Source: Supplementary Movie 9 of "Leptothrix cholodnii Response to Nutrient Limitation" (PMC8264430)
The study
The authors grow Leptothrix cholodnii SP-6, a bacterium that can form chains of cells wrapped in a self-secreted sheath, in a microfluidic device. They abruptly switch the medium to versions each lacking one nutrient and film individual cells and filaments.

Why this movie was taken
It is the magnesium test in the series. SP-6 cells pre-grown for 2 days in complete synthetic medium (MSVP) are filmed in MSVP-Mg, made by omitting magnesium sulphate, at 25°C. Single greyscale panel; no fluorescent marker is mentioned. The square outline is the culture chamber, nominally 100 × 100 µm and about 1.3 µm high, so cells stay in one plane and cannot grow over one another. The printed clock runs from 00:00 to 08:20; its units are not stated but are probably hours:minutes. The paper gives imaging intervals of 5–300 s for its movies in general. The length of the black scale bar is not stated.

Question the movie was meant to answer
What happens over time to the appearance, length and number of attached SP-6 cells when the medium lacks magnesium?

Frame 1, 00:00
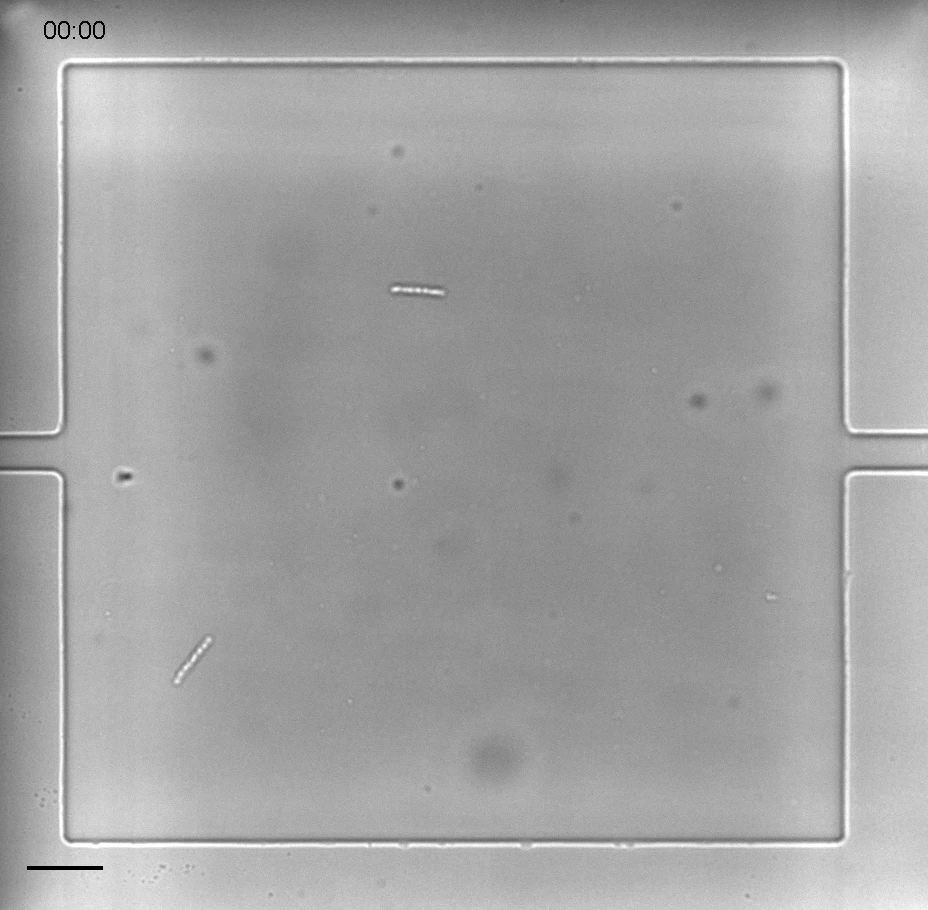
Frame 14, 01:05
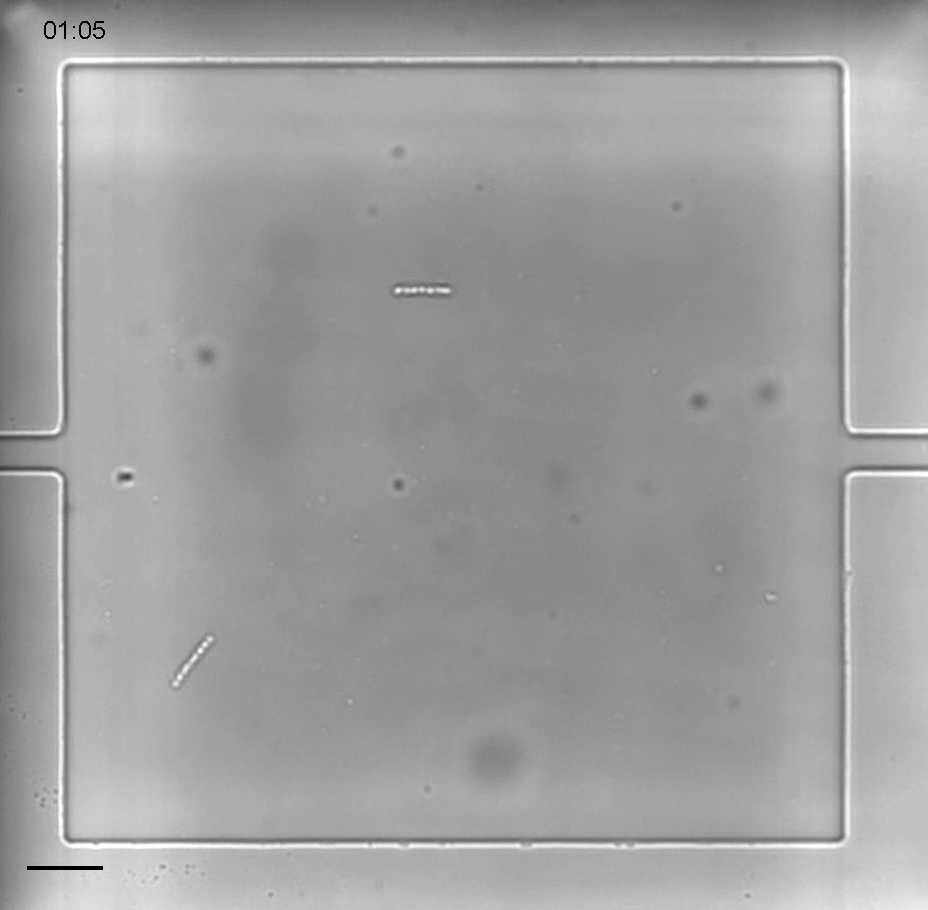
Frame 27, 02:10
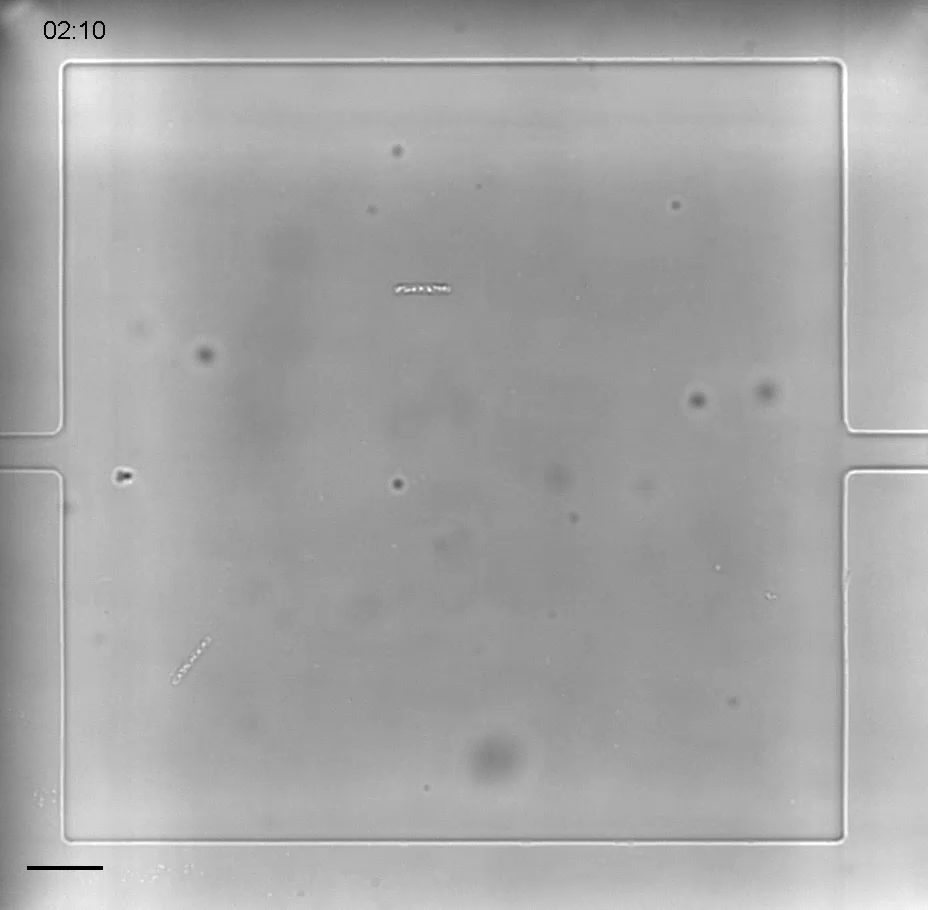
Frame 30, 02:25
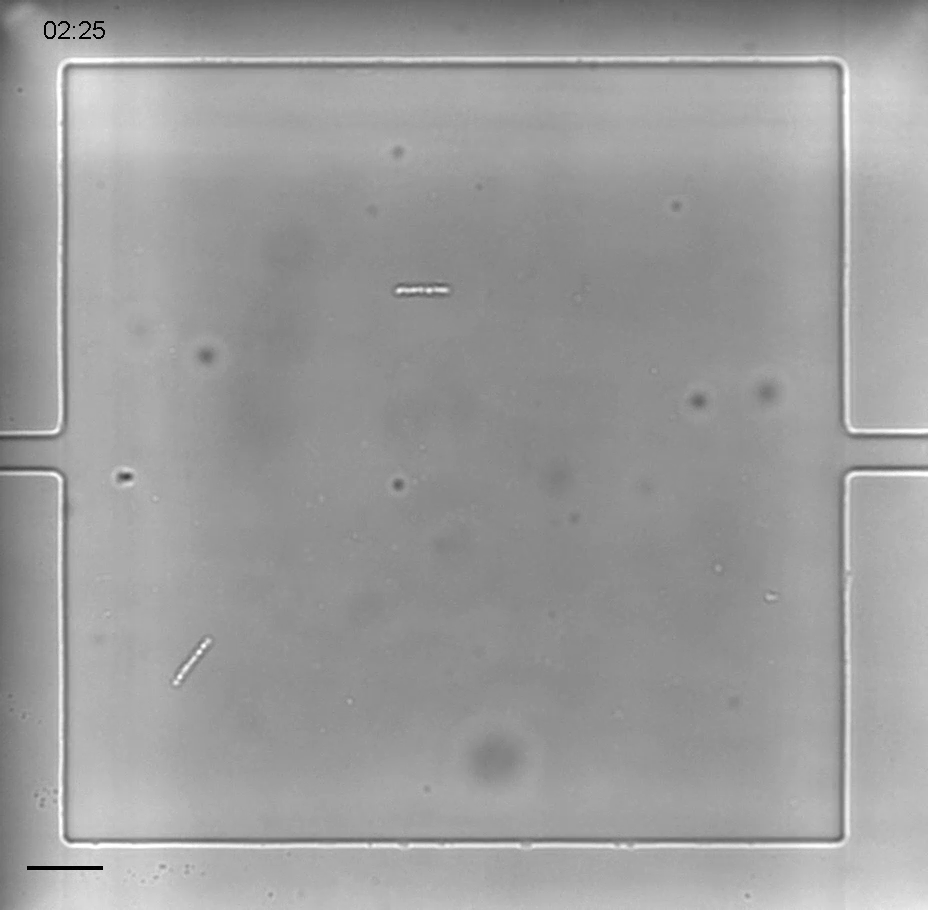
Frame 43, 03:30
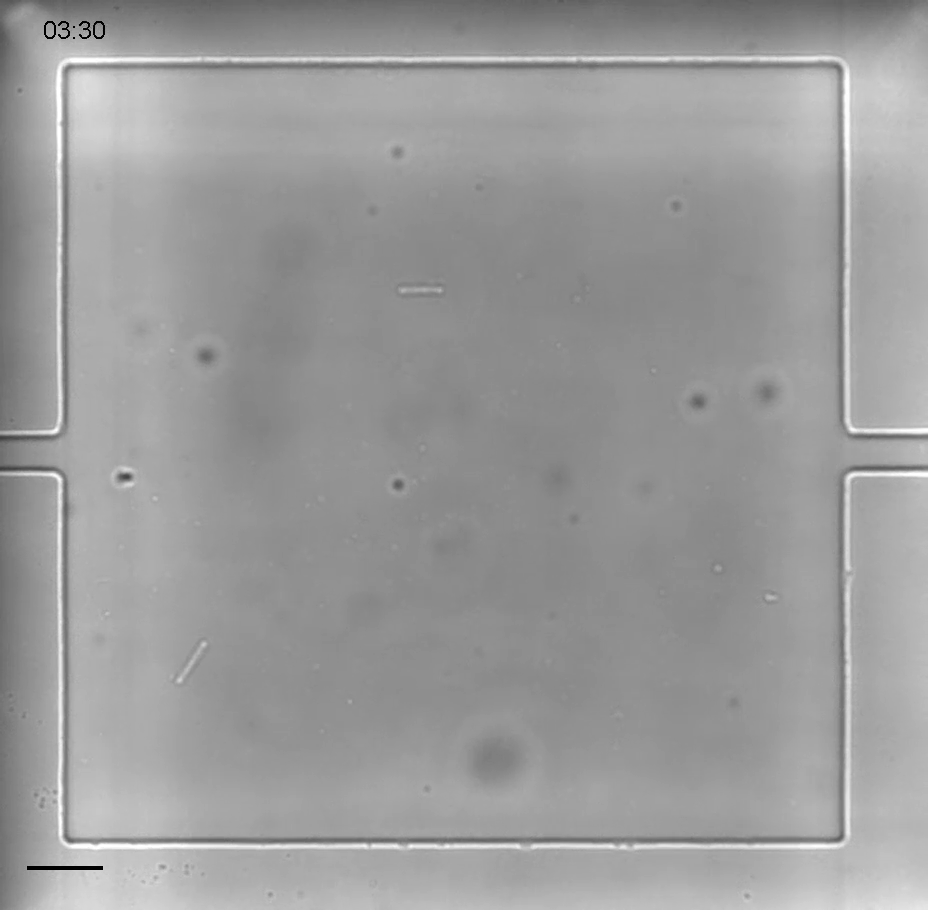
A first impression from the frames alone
Failure comes after only about 7% growth, too little to dilute internal magnesium. Each rod lengthens by only about 7% before shrinking and then collapsing at about 2.6 hours, if the clock is hours:minutes. Growth of that size could dilute a cell's magnesium by only a similar fraction, so simple dilution of reserves cannot explain the failure. The inference is that magnesium either leaks or is exchanged out, or that the vulnerable pool is outside the cytoplasm, for example the ions bridging lipopolysaccharide. That would make this an acute envelope dependency and not slow starvation.

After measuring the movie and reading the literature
Magnesium-starved rods collapse after about 7% growth
Without magnesium, both filmed bacterial rods (2 of 2, one chamber) grew about 7%, shortened again and then lost most of their optical density in the same five minutes; growth during filming could have diluted their magnesium only slightly, but where magnesium was needed is untested.

Tests that would settle the mechanism cannot be run on this movie: there is no magnesium measurement, no calcium or magnesium rescue, no protein-synthesis block and no stated time of medium switch. The image of Supplementary Figure 8, which shows this experiment, could not be opened.

What is seen holds for 2 of 2 rods in one chamber. In focus-matched frames they lengthen 7.2% and 7.5%, peak at about 00:50 and 01:25, then shorten until the top rod is back at its starting length and the bottom rod 4% below it by 02:35. The shortening is uneven, with plateaus, and small steps may be focus; the net rise and fall is well above the roughly 1% scatter. Between 02:35 and 02:40 both rods abruptly lose optical density, settling near a third. Focus, position and background do not change then. Lysis is inferred from appearance and from the paper's own description; no dye was used.

Magnesium omission is the likely cause, about 80%. One measured iron-free cell did not elongate for 2 h 40 min, stayed intact and later grew; one complete-medium cell lengthened about 40% between 01:00 and 02:30. In none of five other movies did the whole field collapse in the sampled frames, although gaps or a pale rod occur in two.

The first reader's argument is half supported. If internal magnesium is conserved, 7% elongation dilutes it about 7%, so dilution during filming is not enough. That does not place the failure in the envelope. Elongation is already slow in the first filmed hour (extrapolated doubling about 8 h against 2.37 h printed), exposure before frame 1 is unknown, and length is a poor proxy for growth once turgor may be changing.

Generic ion bridging of lipopolysaccharide is weakened: the medium should still hold over 0.4 mM calcium chloride, calcium removal or EGTA leaves filaments growing, and the related OUMS1 lives at least three hours in plain pH 7 HEPES. A magnesium-specific envelope role and cytoplasmic failure ending in rupture remain about equally likely; the matched timing also leaves room for an unseen shared trigger.

The source paper already reports lysis within hours without division and proposes outer-membrane instability. What remains is a length course in two rods and a limited arithmetic bound: a small addition. Calcium or magnesium rescue, and a protein-synthesis block in complete medium, would separate the sites.

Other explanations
1. Cytoplasmic magnesium failure with continuing autolysins. For: elongation already slow in the first filmed hour; calcium in the medium does not prevent collapse. Against: wild-type Salmonella is the viable reference after 24 h in 10 µM Mg, but that is not zero Mg and another species. About 45%. Untested.
2. Outer-membrane/envelope loss, the source paper's reading. For: abruptness; Mg stabilises LPS (established knowledge). Against: calcium still present; related strain OUMS1 alive at least 3 h in plain pH 7 HEPES. About 40%, including Mg-specific envelope roles. Untested.
3. Dilution during filming alone. Against: about 7% at most if Mg is conserved. Below 5%; dilution before filming unmeasured.
4. A shared disturbance near 02:40 (flow, pH, osmolarity) as final trigger. For: 2 of 2 rods fail in the same interval. Against: no shift, focus or background change, and shortening came first; but chemistry is invisible. About 15% as trigger, compatible with 1 or 2.
5. Focus/display artefact. Collapse: below 2%. Small length steps: may partly be focus; net rise and fall are not.
6. Phototoxicity or device. The complete, -Ca and -P movies use the same 5-min clock interval without whole-field collapse, but light dose is not stated. About 3%.
7. Sulphate loss with MgSO4. Ammonium sulphate stays as N source. Unlikely.

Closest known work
Nearest, opened: PMC8264430 (source). Same experiment, lysis without division and outer-membrane reading already stated. Left as new: single-rod length course in 2 rods and the limit it sets on dilution during filming.
PMC4381217 (opened in passages): OUMS1, and in ultrapure water SP-6, autolyse in ion-poor water; OUMS1 in acid HEPES is protected by CaCl2, not MgSO4, and survives at least 3 h in pH 7 HEPES. Differs: non-growing suspensions, another stress, opposite ion preference. It cites Mg/Ca suppression of autolysis in other Gram-negatives (originals not opened).
PMC10994381 (opened in passages): Salmonella needs reduced protein synthesis to survive low Mg; differs in species, dose and readout.
PMC10469335, PMC8372035, PMC11612287: search openings only, not opened.

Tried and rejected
First crops missed the rods, redone. Off-focus frames (e.g. 7, 10, 13, 19, 27, 34, 42) give false lengths or contrast and were excluded. Focus, drift and background as causes of the collapse: rejected. Thresholds: top-rod trend unchanged at four levels; bottom rod not so tested.
Results that went against or weaken the reading: shortening is stepwise with plateaus, and weakly focus-correlated. The -Fe cell I measured went from 37.0 px at 02:40 to 53.8 px at 05:20, faster than the paper's printed 14.34 h doubling, so it is a control for temporary growth arrest only; one end of that filament looks dimmer at 13:18. -P filaments show gaps by 06:35-13:15, and a pale thin rod is present in the EGTA movie before and after EGTA, so 'no lysis' there means no whole-field collapse, not zero dead cells. Complete-medium length early frames were contaminated by debris; only frames 13-31 of one cell (33.2 to 46.2 px) are used. In OUMS1, calcium rather than magnesium suppresses acid autolysis.
Not runnable: time of switch (not in the Methods passages read), internal Mg, rescue tests, Supplementary Figure 8 image. Searches found no closer Mg-omission lysis paper.

